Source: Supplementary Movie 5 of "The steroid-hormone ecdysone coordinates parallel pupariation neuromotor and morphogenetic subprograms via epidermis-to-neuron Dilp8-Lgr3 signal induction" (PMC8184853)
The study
The authors film Drosophila melanogaster larvae at the end of the third instar as they form the puparium, the hardened case in which metamorphosis takes place. They describe the movements involved and test what the relaxin-like hormone Dilp8 and its receptor Lgr3 do in them.

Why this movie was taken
It is part of the basic description of normal behaviour around the salivary-gland glue, a secretion known to cement the puparium to its substrate. One larva carries Sgs3::GFP, a salivary-gland glue protein fused to GFP and expressed under its own regulatory regions, so green marks the glue protein. No mutation or treatment is indicated for this animal. Single panel, whole larva on a dark background. The frames carry no clock or scale bar, and the frame interval and playback speed are not stated; many frames in the file are repeats. The caption gives only the movie number, so the content is inferred from the text and frames. Which body side faces the camera is not stated.

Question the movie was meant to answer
What movements does the larva make during this period, and where is the glue protein over time?

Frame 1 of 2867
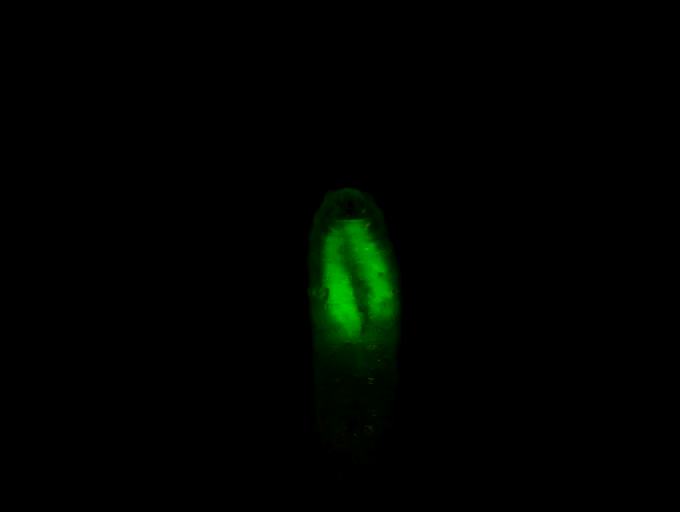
This wandering-stage larva is about to build its puparium, and it still holds its glue inside. Two large salivary glands lie side by side in the anterior body and join through ducts that open into the mouth region. From other work, ecdysone first induces glue genes such as Sgs3 in the gland cells, which pack the mucin-like proteins into granules. A later ecdysone rise triggers exocytosis into the gland lumen, where the glue hydrates and swells the gland before being expelled and spread beneath the animal. Body-wall muscles meanwhile shorten and reshape the larva before its cuticle hardens. In the study, Dilp8 from peripheral tissues and its neuronal receptor Lgr3 are tested for control of this motor program; this apparently unperturbed animal shows how movement and glue release normally fit together.

Here Sgs3::GFP fills two long, broad lobes that converge toward the head, as paired glands should, while no comparable signal lies at the mouth or outside the body. Expulsion has therefore not visibly begun. The glands' breadth suggests that glue may already have reached the lumen, but this whole-animal view cannot separate granules in cells from secreted glue. The faint glow of the head and body wall is probably scattered light or autofluorescence. One frame cannot reveal whether the muscles are contracting.

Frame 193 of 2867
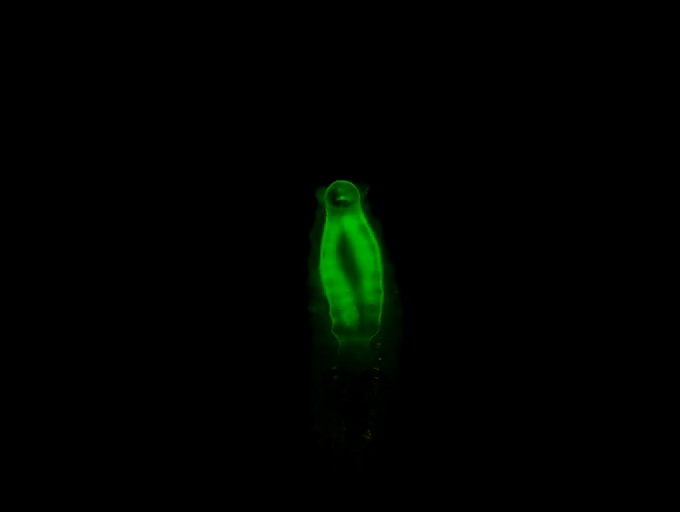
The larva has expelled glue and is spreading it backward over its anterior body. Until about frame 136 the glands hold their load while the front end becomes blunter and more angular, probably because anterior muscles are contracting; in other animals a sustained anterior contraction and a short peristaltic wave precede expulsion [PMC9409817]. At frame 141 Sgs3::GFP appears all at once as a round patch centred on the mouth. The patch swells until frame 151, then sends a single tongue back along the midline, which broadens over both glands and reaches their rear ends by frame 181. The head briefly lifts out of the glue near frame 186 and is back in it by 191. The sharp margin is probably the meniscus of a film between larva and substrate, since the fainter body extends beyond it; this puts the ventral side toward us.

So fast a release supports glue having already been in the lumen. Muscle contraction probably raises internal pressure and squeezes the glands, while body-wall movements and capillarity draw the film backward. Both glands still hold considerable Sgs3::GFP, so emptying is incomplete; wetting also alters light scatter, so gland brightness cannot measure the amount released.

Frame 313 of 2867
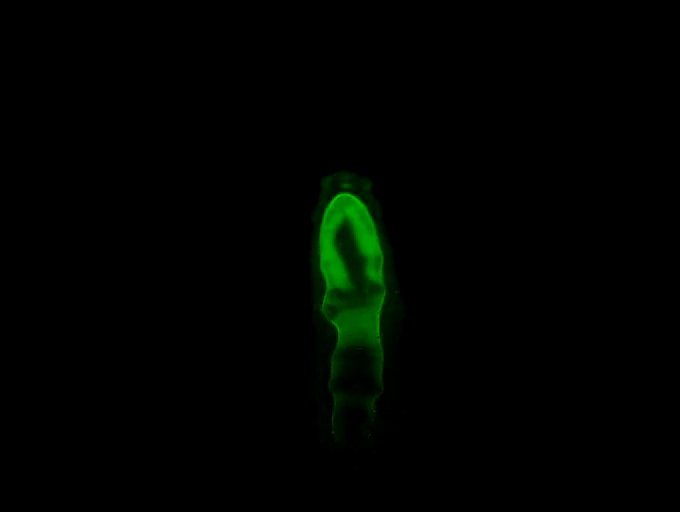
The larva is now spreading its glue along nearly the whole trunk, using repeated body-wall contractions. The glands shift toward the head and back about three times, once every 40 frames or so. In each cycle a brighter Sgs3::GFP band appears behind the glands as they move headward (near frames 226, 266 and 306), and the film's rear margin advances in steps from just behind the glands almost to the tail. Its scalloped edges probably follow the segments, as expected if successive segments press onto the substrate and draw the film along. The last band has moved farther back by frame 311, probably as a thicker pool of glue pushed tailward by peristalsis.

The head stays in the film through frame 306. By frame 311 the film ends in a smooth arc behind the mouth, with the dim head beyond it, so the head has probably lifted or withdrawn from contact. The glands look shorter and slimmer but remain bright. Emptying and longitudinal compression could both contribute, and substantial glue appears to remain inside.

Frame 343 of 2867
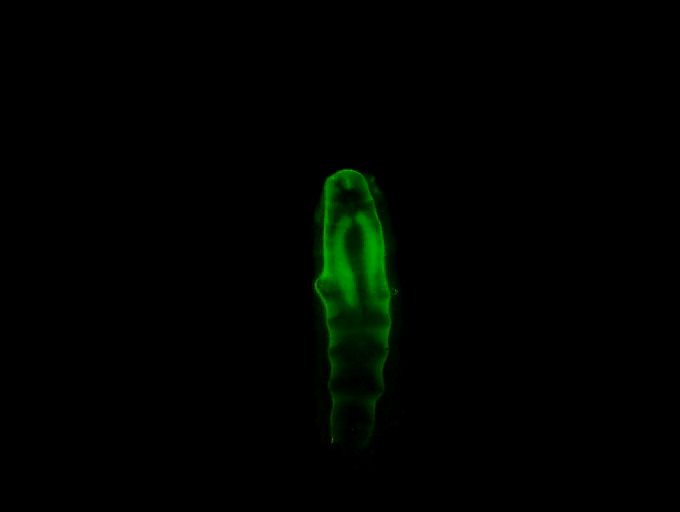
The larva brings its head back into the glue and coats the front end again, so spreading now runs headward as well as tailward. Until about frame 321 the head stays outside the film and the glands stay crowded behind its front edge. The glands then shift tailward, and between frames 326 and 331 the film runs forward around the mouth and broadens over the head. This supports an earlier lift or withdrawal from the substrate. Anterior muscles probably relaxed or extended the front segments, letting capillarity pull glue into the renewed contact. Fine transverse lines ahead of the glands may be cuticle folds or denticle rows.

The bright Sgs3::GFP band behind the glands keeps drifting tailward until about frame 321, then disperses as the narrow trunk there widens, while the thin film near the tail brightens without reaching much farther. The wave has therefore probably delivered part of its pool to the rear. The glands are now roughly a fifth narrower than before release but not clearly shorter since the last note; emptying, stretching and loss of overlying glue could each contribute, and no new jet from the mouth is evident.

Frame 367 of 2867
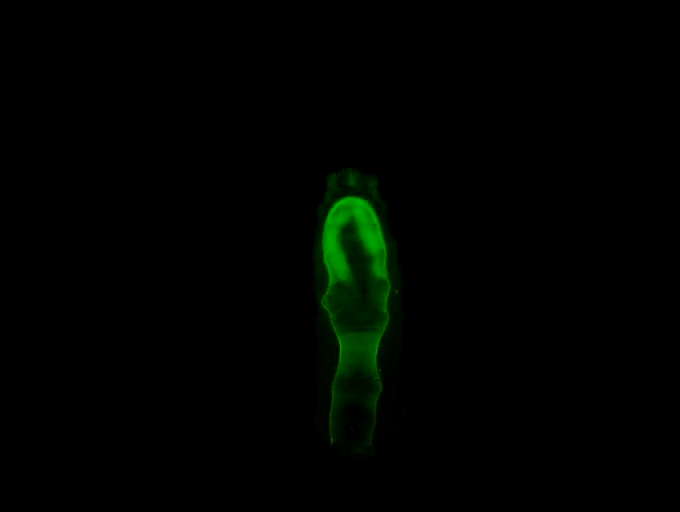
The larva sends a wave of body-wall deformation from behind the glands toward the tail, carrying a thick zone of glue with it, then takes its head out of the film. The glands' rear ends first shift headward and a bright Sgs3::GFP band forms behind them. The band then becomes a narrow waist and passes over successive segments toward the tail. The tail margin barely moves, so the wave mainly redistributes glue within the existing film. Probably the contracting segments arch off the substrate, where the glue deepens and its meniscus pulls inward. In other larvae, head-to-tail waves drive backward crawling; here the tail stays in place.

The film covers the head until about frame 361, then quickly retreats to an arc at the glands' front. The dim head remains about where it was, favouring lifting over withdrawal. The glands are still bright, and no new expulsion is visible.

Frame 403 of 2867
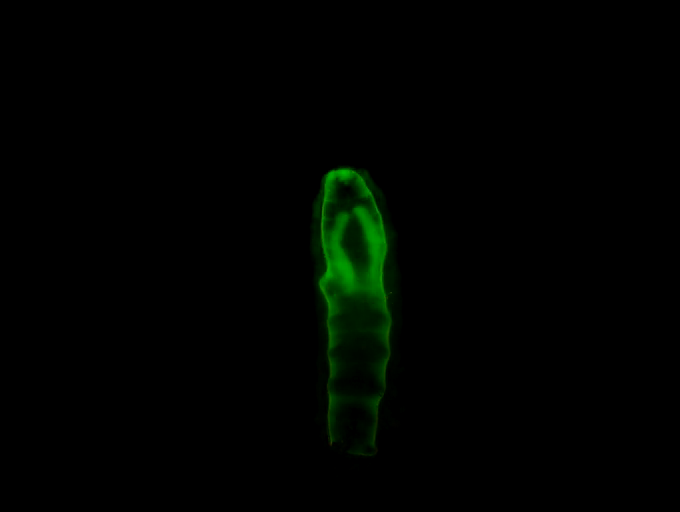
The larva finishes its tailward wave and then lowers its head back into the glue, repeating the lift-and-reapply sequence seen earlier. The waist has shifted slightly tailward by frame 373 and is gone by frame 379, leaving a broader trunk with regular segmental scallops, as expected if the contracted segments relax and settle back onto the substrate. The film's rear edge gains a little ground on one side of the tail as the wave ends, so some glue may reach new surface.

The head stays outside the film until about frame 391, with a blurred Sgs3::GFP spot near the mouth. This is probably glue clinging to the raised mouth region, though a small fresh release is possible. By frame 397 the film has reached the head tip as a narrow tongue, and it then broadens, probably by capillary wetting. The glands slide tailward and look slimmer and more separated as the anterior body extends; losing the overlying glue pool could also slim them, so this is weak evidence of further emptying.

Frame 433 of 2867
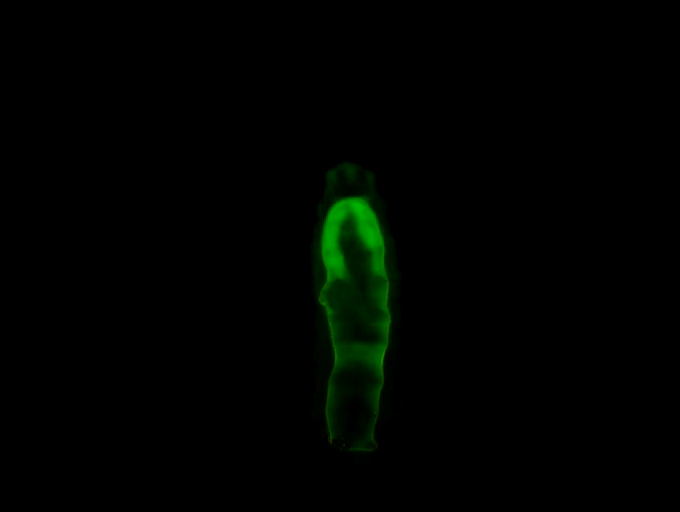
The larva starts another tailward body-wall wave while its head is still in the glue, then lifts the head with that wave partway down the trunk. This repeats the order of the last cycle and suggests a rhythmic motor pattern rather than isolated contractions. Sgs3::GFP thickens behind the glands by frame 408, a waist forms there by frame 418, and the glue-filled waist then moves toward the tail as the segments behind the glands widen again. The tail edge gains no new ground; as the wave reaches the posterior trunk near frame 426, the edge instead steps headward by 1-2% of body length, so the shortening segments probably tug the tail forward slightly.

At the head, the film narrows into a rounded cap by frame 428, then retreats to the glands by frame 433 while the dim head stays ahead. The meniscus probably tightens as the head lifts, then detaches. A shifting patch near the mouth probably reflects mouthpart movement or uneven glue depth. The bright arch now joining the gland fronts may combine crowded glands with pooled glue, so it does not show new secretion.

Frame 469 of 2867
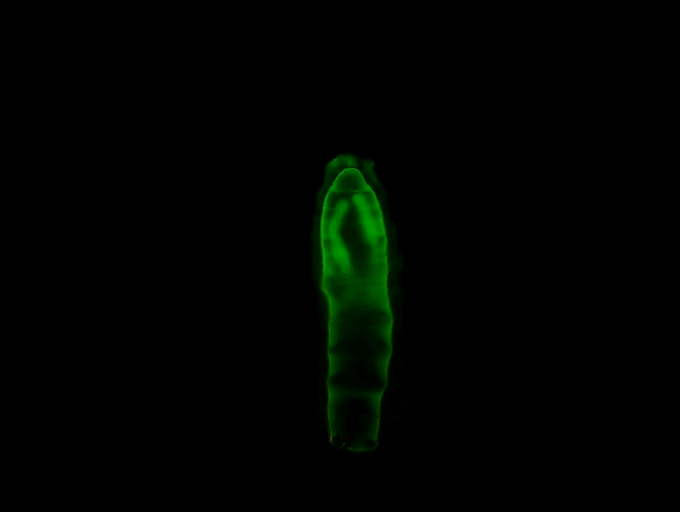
The larva completes one cycle, pauses, and begins another, strengthening the case for a rhythmic motor pattern. The waist is gone by frame 439, and by frame 445 the trunk has settled into regular segmental scallops. The body shape then barely changes until about frame 457, while the head stays outside the film with a blurred Sgs3::GFP spot near the mouth, probably clinging glue. This quiet phase suggests that the segments rest between waves.

Head contact then returns: by frame 463 the film has run forward as a tapering tongue, though the dim front rim of the head still lies beyond it. The bright arch separates into two slim glands, supporting a contribution from crowding and pooled glue. By frame 469 the glands have shifted slightly headward and Sgs3::GFP has thickened behind them, as at the start of the previous wave. The next one is therefore probably beginning. The tail margin gains no clear ground, so the glue is still mainly being reworked within the existing film.

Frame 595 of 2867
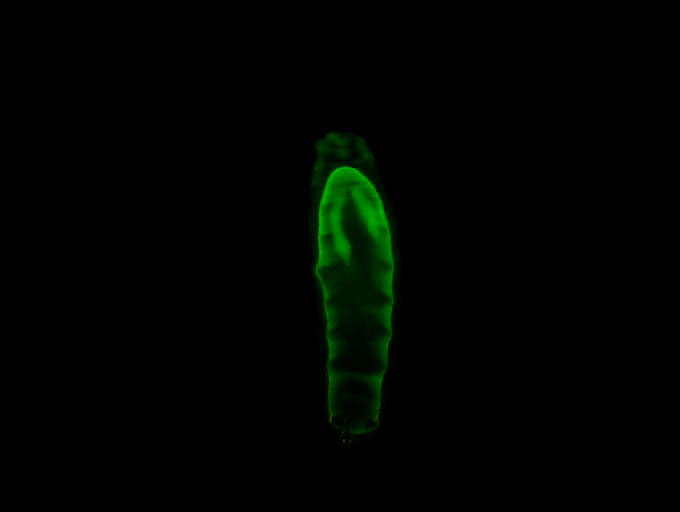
The larva keeps cycling between trunk waves and head dabs, and it now clearly creeps headward. Two waves pass, reaching the posterior trunk near frames 491 and 568. The mouth is in the film as each wave crosses the mid-trunk and comes out as it nears the tail, by frames 496 and 571; in between, the head is dabbed back by frame 531. At frame 574 the film's front is drawn into a lopsided peak, probably a meniscus clinging to the lifting head before it rounds off.

Tail, segment scallops and glands all shift headward, leaving a cluster of specks behind the tail that had lain within its edge, so the larva has moved over its substrate. The tail gains about 6% of body length, mostly in steps as each wave arrives at the rear. The shortening posterior segments therefore probably pull a loosely held tail toward a better-anchored front, although head-to-tail waves accompany backward crawling in ordinary locomotion [PMC4637366].

The film moves with the body and shows no obvious Sgs3::GFP trail, suggesting the glue is still fluid. The pool ahead of the glands is bright, but redistribution could explain it without new secretion.

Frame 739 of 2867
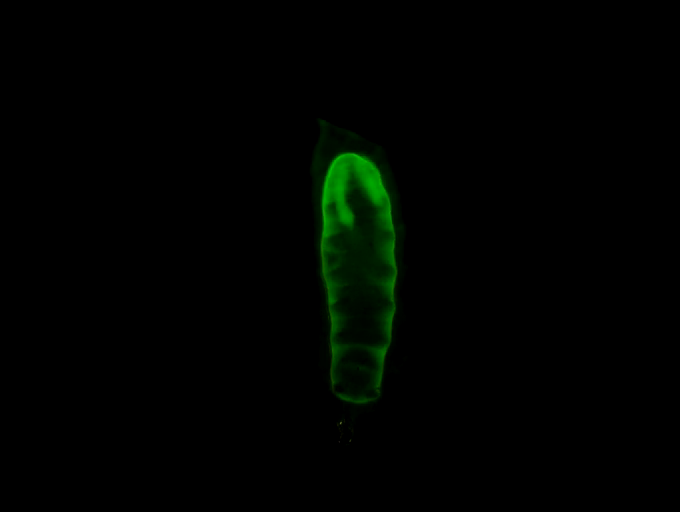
The larva sends two more waves toward its tail and continues to creep headward. The first passes behind the glands near frame 616 and reaches the posterior trunk near 646; the second follows from about 691 to 720. The tail moves forward as each wave reaches it, holds still between about frames 661 and 701, and gains about 10% of body length in all. Posterior scallops smooth out as the wave arrives and return when it has passed. The repeated timing favours shortening posterior segments dragging a loosely held tail toward a better-anchored front. Successive waves now come about 75-80 frames apart, against about 60 near frame 400, so the rhythm is slowing.

The tail now sits well clear of the specks, with at most a faint Sgs3::GFP streak between them, so the glue still appears fluid enough to travel with the body.

The head wets fully at frame 619 but only partly at frame 691. From about frame 661 its front is cut along a straight oblique line that stays fixed in the field, so the head is passing behind an edge or pressing on a barrier; by frame 739 the mouth can no longer be seen. The glands remain bright, and their crowding forward does not establish further emptying.

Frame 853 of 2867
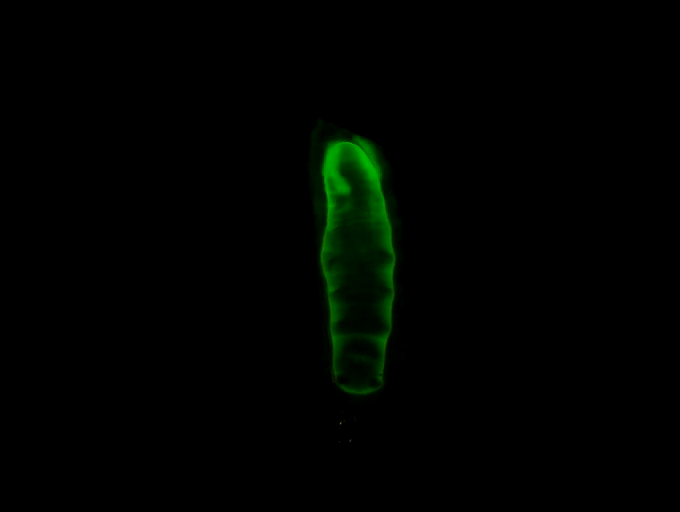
The larva completes another trunk wave with another step headward, then starts the next. The film's front advances first, mostly by frame 761, while the tail holds still. Mid-trunk and then posterior scallops smooth out through frame 815 and the tail is drawn forward by about 5% of body length, mainly by frame 834, when the scallops return. This order supports a front that anchors before the shortening trunk pulls up the rear. The wave takes about 40 frames to run from behind the glands to the posterior trunk, against about 25 near frame 410, so each wave is slowing as well as coming less often.

As the front extends, the glands separate behind a darker cap, so the earlier bright arch was probably crowding and pooled glue. By frame 853 they are pushed headward again and the trunk behind them has narrowed, as at earlier wave onsets. A blurred Sgs3::GFP patch now lies outside the film, probably the front of a gland in a lifted front end. The fixed straight edge still cuts off the head and hides the mouth, so fresh release can be neither shown nor excluded.

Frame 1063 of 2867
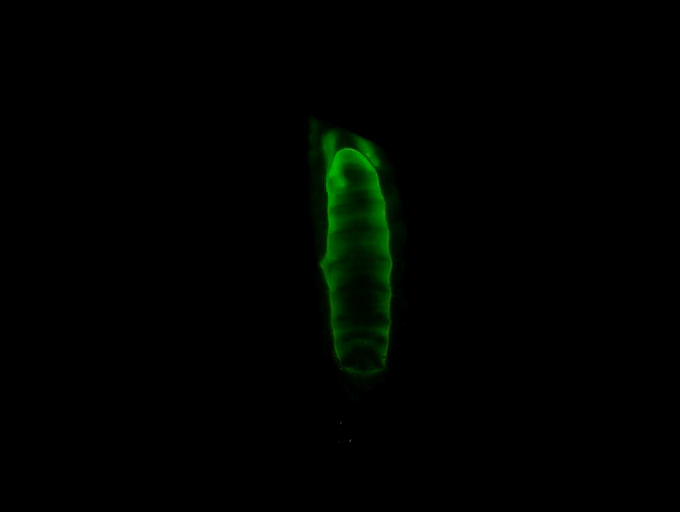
The larva completes one more trunk wave, then shortens more strongly along its whole length. The wave is slow, leaving the glands near frame 866 and reaching the posterior trunk near 926; posterior scallops soften by frame 923 and return by frame 958 with the tail about 4% of body length farther forward. The front end lifts briefly near frame 976, leaving the gland fronts outside the film, and resettles by about 991. The glands crowd headward again at frame 993 and spread by frame 1028, yet the tail makes no net gain, so this contraction may have been partial or restricted to the front.

By frame 1063 the tail has jumped headward while more of the front end has come off the film. Trunk scallops are flatter, posterior folds lie closer together, and the tail edge is flattened. Longitudinal muscles are probably shortening many segments together, perhaps opening a new motor phase, though a strong wave caught midway could look similar.

Paired Sgs3::GFP patches now lie ahead of the film, one continuous with its gland. They are probably glands inside the lifted front end rather than fresh glue, although the mouth is out of view. The pointed margin on one flank is probably a meniscus pinned locally as the trunk pulls inward.

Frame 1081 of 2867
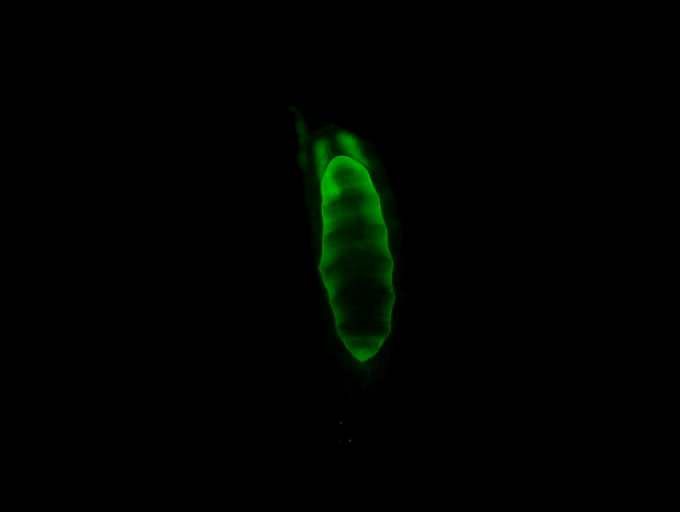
The larva peels more of its front end off the glue, partly lays it back, and then narrows its tail contact. By frame 1071 the film has retreated to a small arc and the anterior trunk behind it is more evenly bright, probably because glue deepens as those segments arch away. The film then runs forward again by frame 1081 and darker segmental bands return, as expected if the segments press down and thin it.

The posterior mid-trunk stays dark and scalloped, so no travelling waist links the two ends. Only late does the tail margin move headward, from a blunt edge with a small bulge to a taper ending in a bright Sgs3::GFP cap. Posterior segments probably shorten or lift, pooling glue beneath the tail. This favours a motor phase different from the earlier waves, though it remains tentative.

The two gland lobes ahead of the film now look clearly like lifted, still-loaded glands; the mouth lies out of view, so release there cannot be judged. The pointed flank margin flattens as its pinned meniscus lets go.

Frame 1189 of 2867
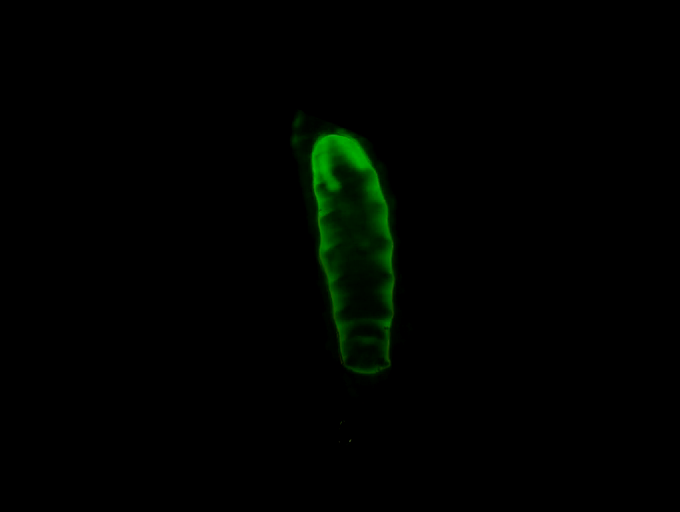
The larva lays both ends back onto the glue while a disturbance runs from tail to head, opposite to the earlier waves. The tail first drops back quickly, its bright Sgs3::GFP cap giving way to a broad, squared contact by frame 1135. That supports the cap having been glue pooled under lifted segments. Fine transverse lines and softened scallops then appear progressively farther forward: in the posterior trunk at frames 1117-1135, mid-trunk by 1153, and just behind the glands by 1171. The lines are probably cuticle folding as segments shorten. Scallops return behind the disturbance, and behind the glands by frame 1189.

In other larvae, tail-to-head waves drive forward crawling [PMC4637366], and peristalsis in both directions has been described during glue spreading [PMC9409817], so the tail retraction in my last note was perhaps the start of this wave. The tail ends about 4% of body length headward of where it lay before the strong shortening.

The film's front gradually covers the lifted glands as the anterior body settles. Both glands remain bright, and one shows a hooked rear end.

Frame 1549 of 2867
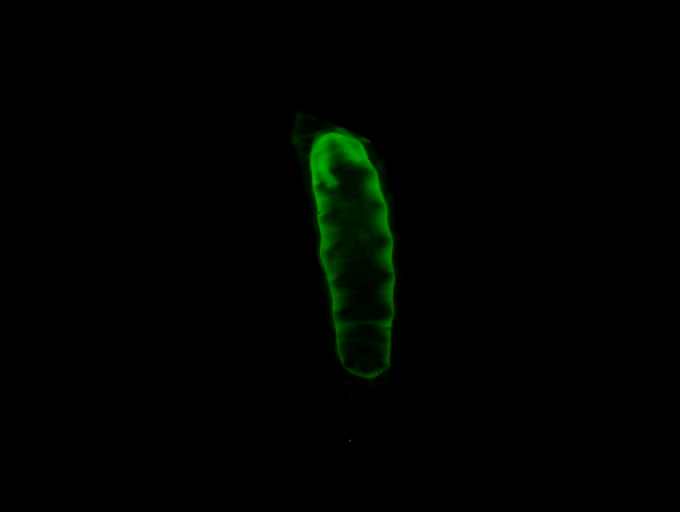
The larva stops the wave cycle and becomes nearly still, ending the vigorous spreading phase. Between frames 1189 and about 1220 the front end makes one more small adjustment: the glands shift slightly headward, the rear end of the unhooked gland draws forward, and the film's front reshapes. The glands then drift back a little, while the trunk scallops hold the same pattern through frame 1549. Earlier waves took far fewer frames than this, so several full cycles are unlikely to have been missed.

The tail edge slowly rounds and moves slightly backward as its fine transverse fold fades, probably because posterior segments relax and settle. The motor circuits may have fallen quiet, or stiffening glue may resist movement; from other work, glue begins to harden within seconds and is fully solid after 3-5 minutes [PMC9409817], but the movie's real duration is unknown and stillness alone cannot prove it here.

A small Sgs3::GFP wedge has lain beside the front since this adjustment, perhaps glue left as the margin moved inward. Both glands keep signal; the mouth remains hidden beyond the fixed edge, so further release cannot be judged.

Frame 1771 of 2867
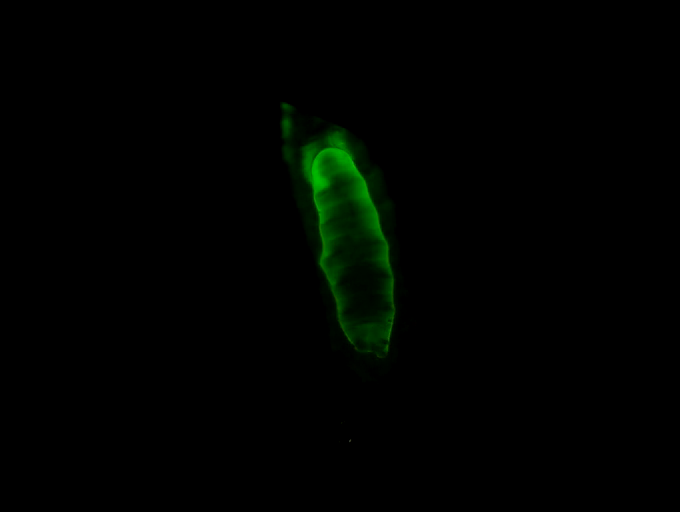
The larva resumes moving, now with a slow whole-body shortening and a sideways reach instead of waves. From about frame 1566 to 1726 the tail margin creeps headward by about a tenth of the body length, far more slowly than in the wave steps, and no band travels along the trunk. Longitudinal muscles are probably contracting together; in other animals head waving and then occasional whole-body contractions follow glue spreading and remodel the puparium [PMC9409817].

The film's front recedes and both Sgs3::GFP-filled glands come to lie ahead of it, probably as the front end lifts. Near frames 1696-1711 the front end swings far toward one flank and a bright knob appears at its tip, then it pulls back by 1721. The knob may be clinging glue; the fixed edge still cuts across the head and a gland, so the mouth cannot be followed.

The tail contact narrows abruptly to a small bright tab by frame 1736, then broadens by 1771, probably as posterior segments lift and settle. Faint body outline shows beyond the film at the sides and tail, so contact is shrinking as well as the body shortening. This re-wetting argues that the glue is still fluid, at least at the tail, although one flank point stays pinned.

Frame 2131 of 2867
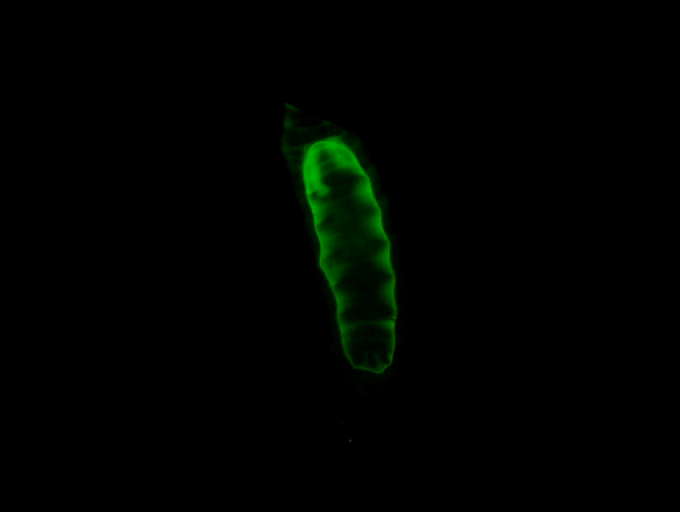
The larva lays its body back onto the glue and falls nearly still again, so the lift in my last note was a temporary reach. The rear settles first: by frame 1831 the tail margin has moved backward while the glands still lie ahead of the film, and it goes on relaxing slowly for a few hundred frames. By frame 1891 the film has run forward over both glands and the tail contact is broad and blunt. No travelling disturbance accompanies this, so the body-wall muscles are probably relaxing together. Re-wetting at both ends shows the glue was still fluid.

From then on the margin and segmental scallops barely change. The trunk midline is dark while Sgs3::GFP is brighter along the flanks, as expected if relaxed segments press flat and displace glue sideways. The hooked gland's rear end still shifts slightly back and forth, so small internal movements probably continue. Since an earlier pause ended in renewed movement, this stillness need not mean the glue has set. Both gland regions keep signal.

